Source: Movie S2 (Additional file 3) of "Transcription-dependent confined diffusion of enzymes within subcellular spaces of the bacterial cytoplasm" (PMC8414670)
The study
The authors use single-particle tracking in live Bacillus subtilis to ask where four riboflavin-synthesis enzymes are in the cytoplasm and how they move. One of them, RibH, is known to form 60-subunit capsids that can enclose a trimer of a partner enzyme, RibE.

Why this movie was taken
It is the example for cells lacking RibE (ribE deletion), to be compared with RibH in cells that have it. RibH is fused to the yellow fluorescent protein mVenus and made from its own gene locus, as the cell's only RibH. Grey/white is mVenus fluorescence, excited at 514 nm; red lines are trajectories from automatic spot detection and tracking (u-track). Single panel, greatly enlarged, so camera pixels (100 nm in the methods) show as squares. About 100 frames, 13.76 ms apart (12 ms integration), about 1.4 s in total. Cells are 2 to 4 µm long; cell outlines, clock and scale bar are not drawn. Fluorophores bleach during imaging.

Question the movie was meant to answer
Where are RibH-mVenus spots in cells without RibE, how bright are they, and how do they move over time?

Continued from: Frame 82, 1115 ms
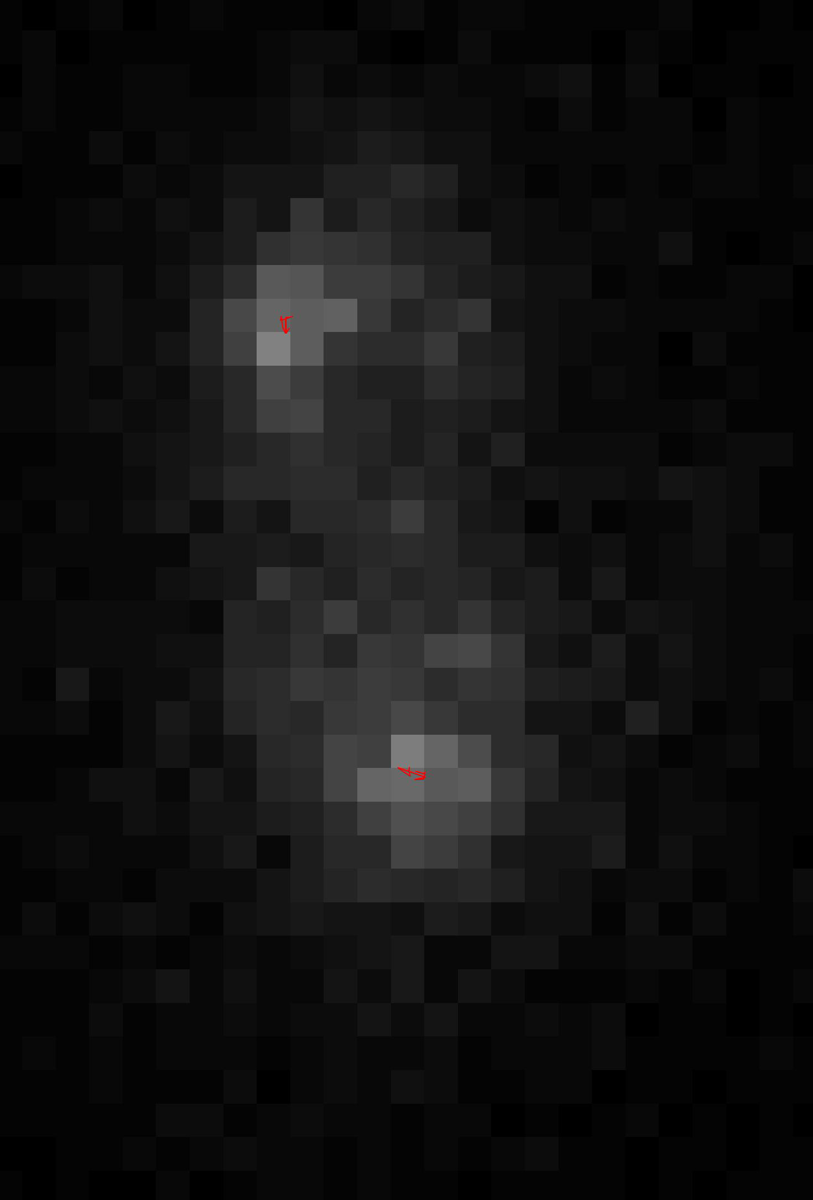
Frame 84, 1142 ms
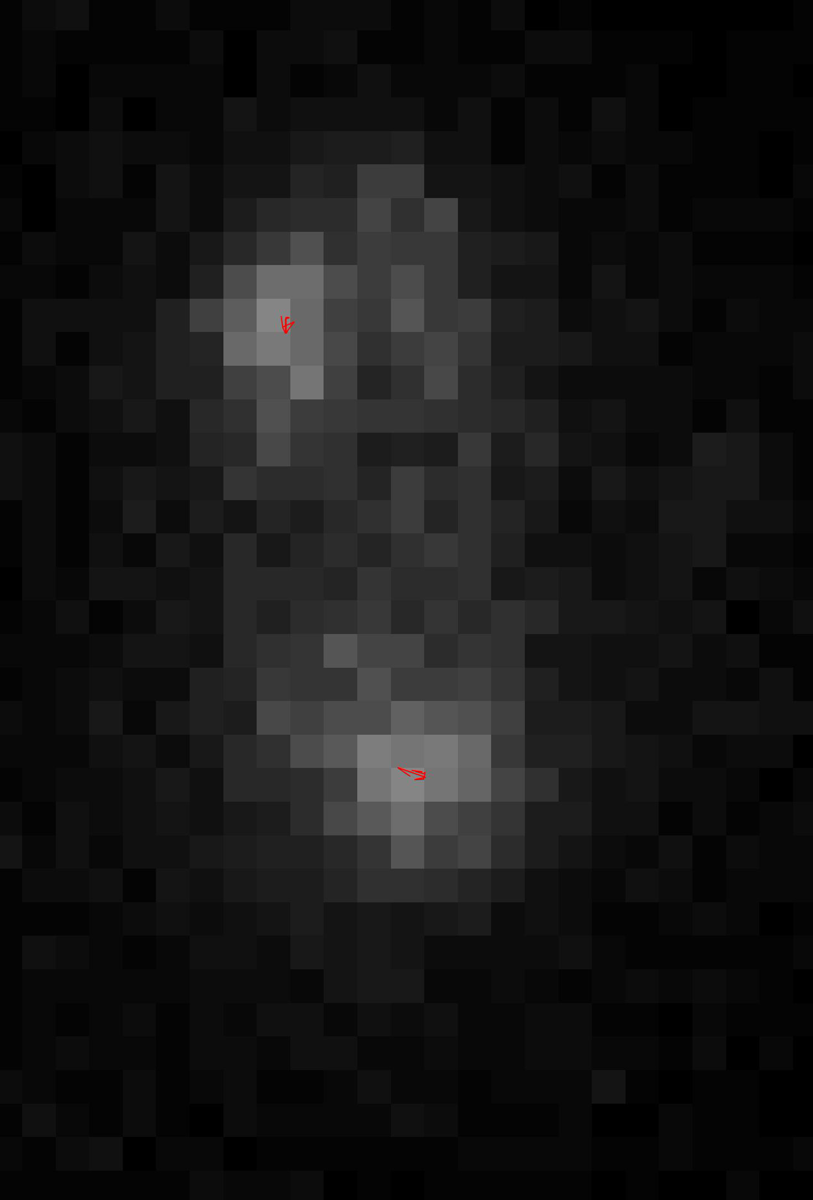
The two tracked RibH spots remain confined without RibE. Over these 28 ms their new steps fall inside the existing trails, about 50 nm across for one and 80 nm for the spot that began brightest, and they are still about 1.4 µm apart. The brightest pixel within each spot shifts from frame to frame while the fitted position barely moves. Photon noise probably accounts for most of this, although RibH particles shuffling within a spot broader than the diffraction limit would look similar.

Both spots and the haze brighten modestly by 1142 ms, and the two spots are about equally bright. The surrounding glow rises too, which fits excitation better than RibH recruitment. It also shows that mVenus bleaching has not erased either assembly.

Around the weaker paired spot's site, signal forms an elongated streak toward the cell end rather than a compact spot at 1142 ms. It could be that particle blended with unresolved mobile RibH, so it cannot be told apart in this frame. Mid-cell RibH remains diffuse and untracked.

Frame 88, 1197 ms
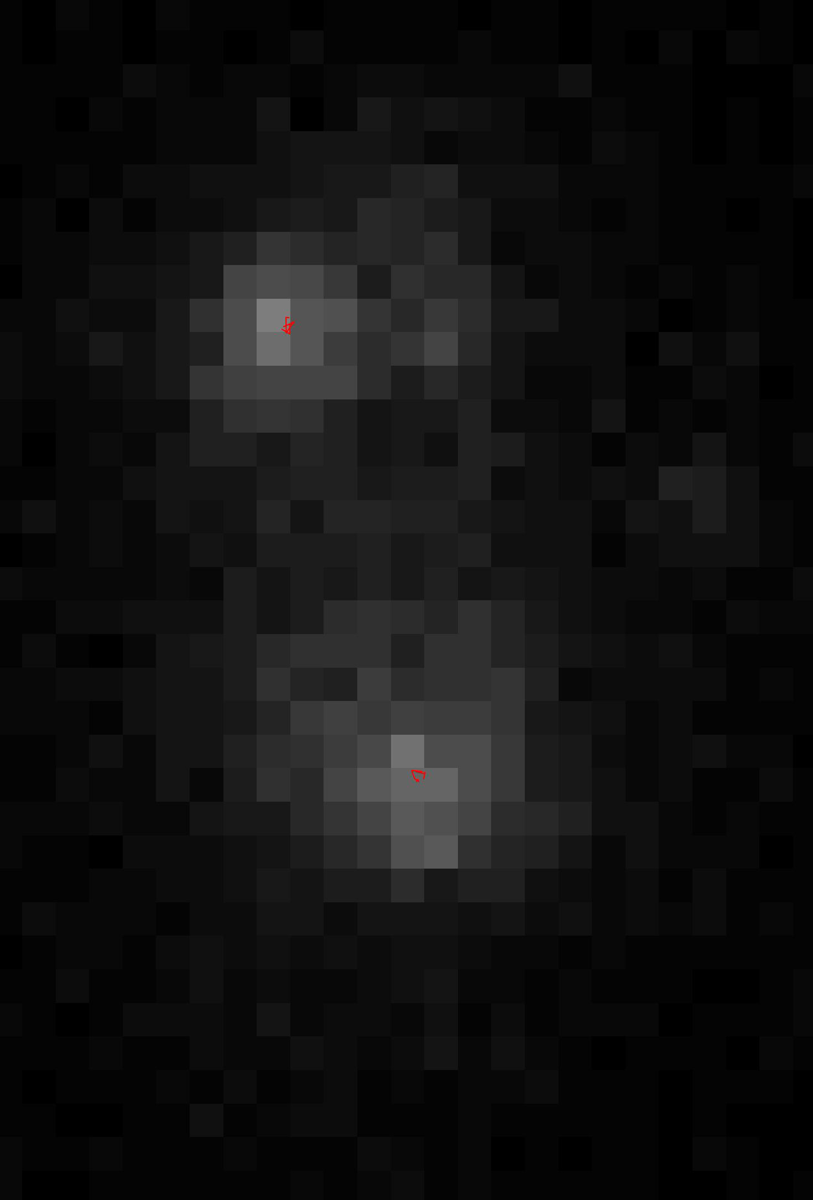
The two tracked RibH spots are still confined without RibE. At 1197 ms they remain about 1.4 µm apart, when free diffusion at 0.1 µm²/s would typically have carried each about 690 nm. The trail of the spot that began brightest shrinks from about 80 to 40 nm as older steps drop out, so its widening at 1060 ms was probably localisation error rather than loosening of whatever holds it.

The weaker paired spot probably persists: at 1156 ms a compact spot stands about 0.45 µm from its neighbour, the original spacing. Weaker signal remains there at 1170 ms and again at 1197 ms, still untracked. Another RibH particle at that site cannot be excluded.

By 1197 ms the mid-cell haze and the spot that began brightest are dimmer, while its counterpart keeps a bright core. Bleaching, flicker or focus could explain this; RibH redistribution is not needed.

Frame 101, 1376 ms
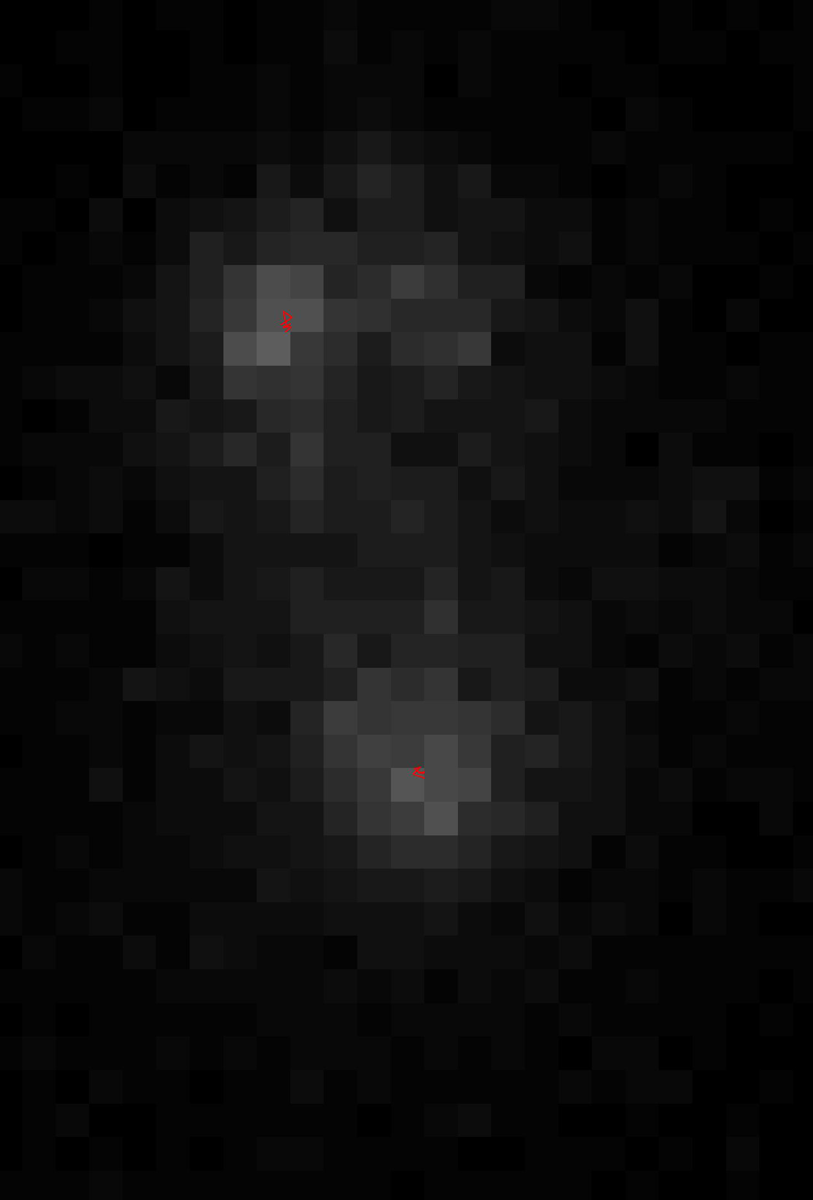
The two tracked RibH spots stay confined in the RibE-free cell for the whole 1.38 s. They are still about 1.4 µm apart at 1376 ms, when free diffusion at 0.1 µm²/s would typically have carried each about 740 nm, and recent trails mostly span only about 25-60 nm, close to what localisation error alone could give. Crowding that merely slows RibH would not be enough: attachment, a solid aggregate, or many particles trapped together so that only their combined centre is still could all explain it, and this movie cannot tell which.

Both spots and the haze dim at 1225 ms, are brightest at 1321-1335 ms and dim again by 1376 ms, with the surrounding glow, so these swings are flicker in excitation. Beneath them, the spot that began brightest stands only about half as far above the haze as at the start and is now slightly weaker than its counterpart. Bleaching or defocus could do this without RibH loss.

The weaker paired spot returns as a compact spot at 1335 ms, at its original place though untracked, and signal stays there to 1362 ms, so it probably persisted throughout with fewer emitting mVenus copies.

In this cell, then, RibH stays concentrated in stable, nearly immobile spots without RibE, while dim, untracked RibH probably contributes to the haze. Whether RibE changes their brightness or motion needs many cells of both kinds.

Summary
RibH makes the penultimate intermediate of riboflavin synthesis. From other work, it assembles into 60-subunit shells that can enclose RibE, in equilibrium with free pentamers [PMC9048828]. In this *Bacillus subtilis* cell without RibE, RibH-mVenus is still concentrated in a few spots over dimmer haze, which probably includes smaller or faster RibH plus out-of-focus light.

At 0 ms, three spots are tracked: a pair near one end and a brighter one toward the other. The weaker paired spot loses its track at 138 ms, returns by 234 ms and drops out again at 316 ms. Signal remains at its site, fading over about 0.7 s and still forming a compact spot at 1335 ms, so it probably persists near the detection limit. The other two stay about 1.4 µm apart until 1376 ms. A faint mid-cell patch shows early (14-138 ms) and again at about 757-991 ms, but is tracked only at 839-894 ms.

Everything, including the glow around the cell, dims by about 30% near 234-248 ms and stays dimmer, with shared flicker and recoveries at 922 and 1101 ms. This points to varying excitation more than bleaching, focus or RibH loss.

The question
The movie answers this partly. Location is clear within the fluorescent area: RibH spots lie toward both ends (0, 316, 771, 1101 and 1376 ms), though cell outlines and DNA are not shown. Brightness is only relative. One spot has a peak roughly 1.5-1.7 times its neighbours' at 0 ms, then loses that lead over the first half second, dips further near 800 ms and recovers only in part, ending slightly below its counterpart. The three spots together hold roughly a third of the cell's signal; the haze holds the rest. Copy number and shell closure cannot be read. Movement is clear for two spots: each stays within tens of nanometres of its start, whereas free diffusion at 0.1 µm²/s would typically cover 740 nm by 1376 ms. Fast RibH is largely missed by tracking. In the companion movie of RibH-mVenus in cells with RibE, drawn trails commonly span 0.3-0.7 µm, against under 0.1 µm here, but that movie is far dimmer and may show fewer copies per spot. One cell cannot show what deleting RibE changes.

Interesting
1. Both persistent spots appear held in place rather than slowly wandering. In cells with RibE, even the slowest RibH class diffuses at about 0.09 µm²/s and the class assigned to capsids at about 0.37 µm²/s [PMC9048828], so crowding that merely slows a shell is not enough. The two spots are also broader than the weak paired spot, so they may be clusters, or many shells moving inside a pocket with a steady centre. Attachment to ribosomes, proposed for slow RibH [PMC9048828], or aggregated fusion protein, which also collects at *B. subtilis* poles [PMC10536567], would fit too. Bleaching all but one mVenus per spot before tracking, with fixed-cell controls for localisation error, would separate a moving crowd from a fixed assembly.

2. The paired spots sit about 0.45 µm apart across the cell, with dimmer cytoplasm between them, and mid-cell is also dim at 316 and 1376 ms. Exclusion from the nucleoid is possible and known for RibH in cells with RibE [PMC9827431], as is a position near the membrane; a division site could also dim mid-cell. Confidence is low. DNA and membrane stains, and blocking transcription, would test these.

3. The recurring mid-cell patch may be a smaller RibH assembly held at one site and hovering near detection. Its return to the same place makes chance noise less likely, but confidence is moderate at best. Photobleaching recovery at individual spots would test exchange with the haze, single-mVenus calibration would estimate copy number, and assembly-defective RibH would test whether such signals require shells.

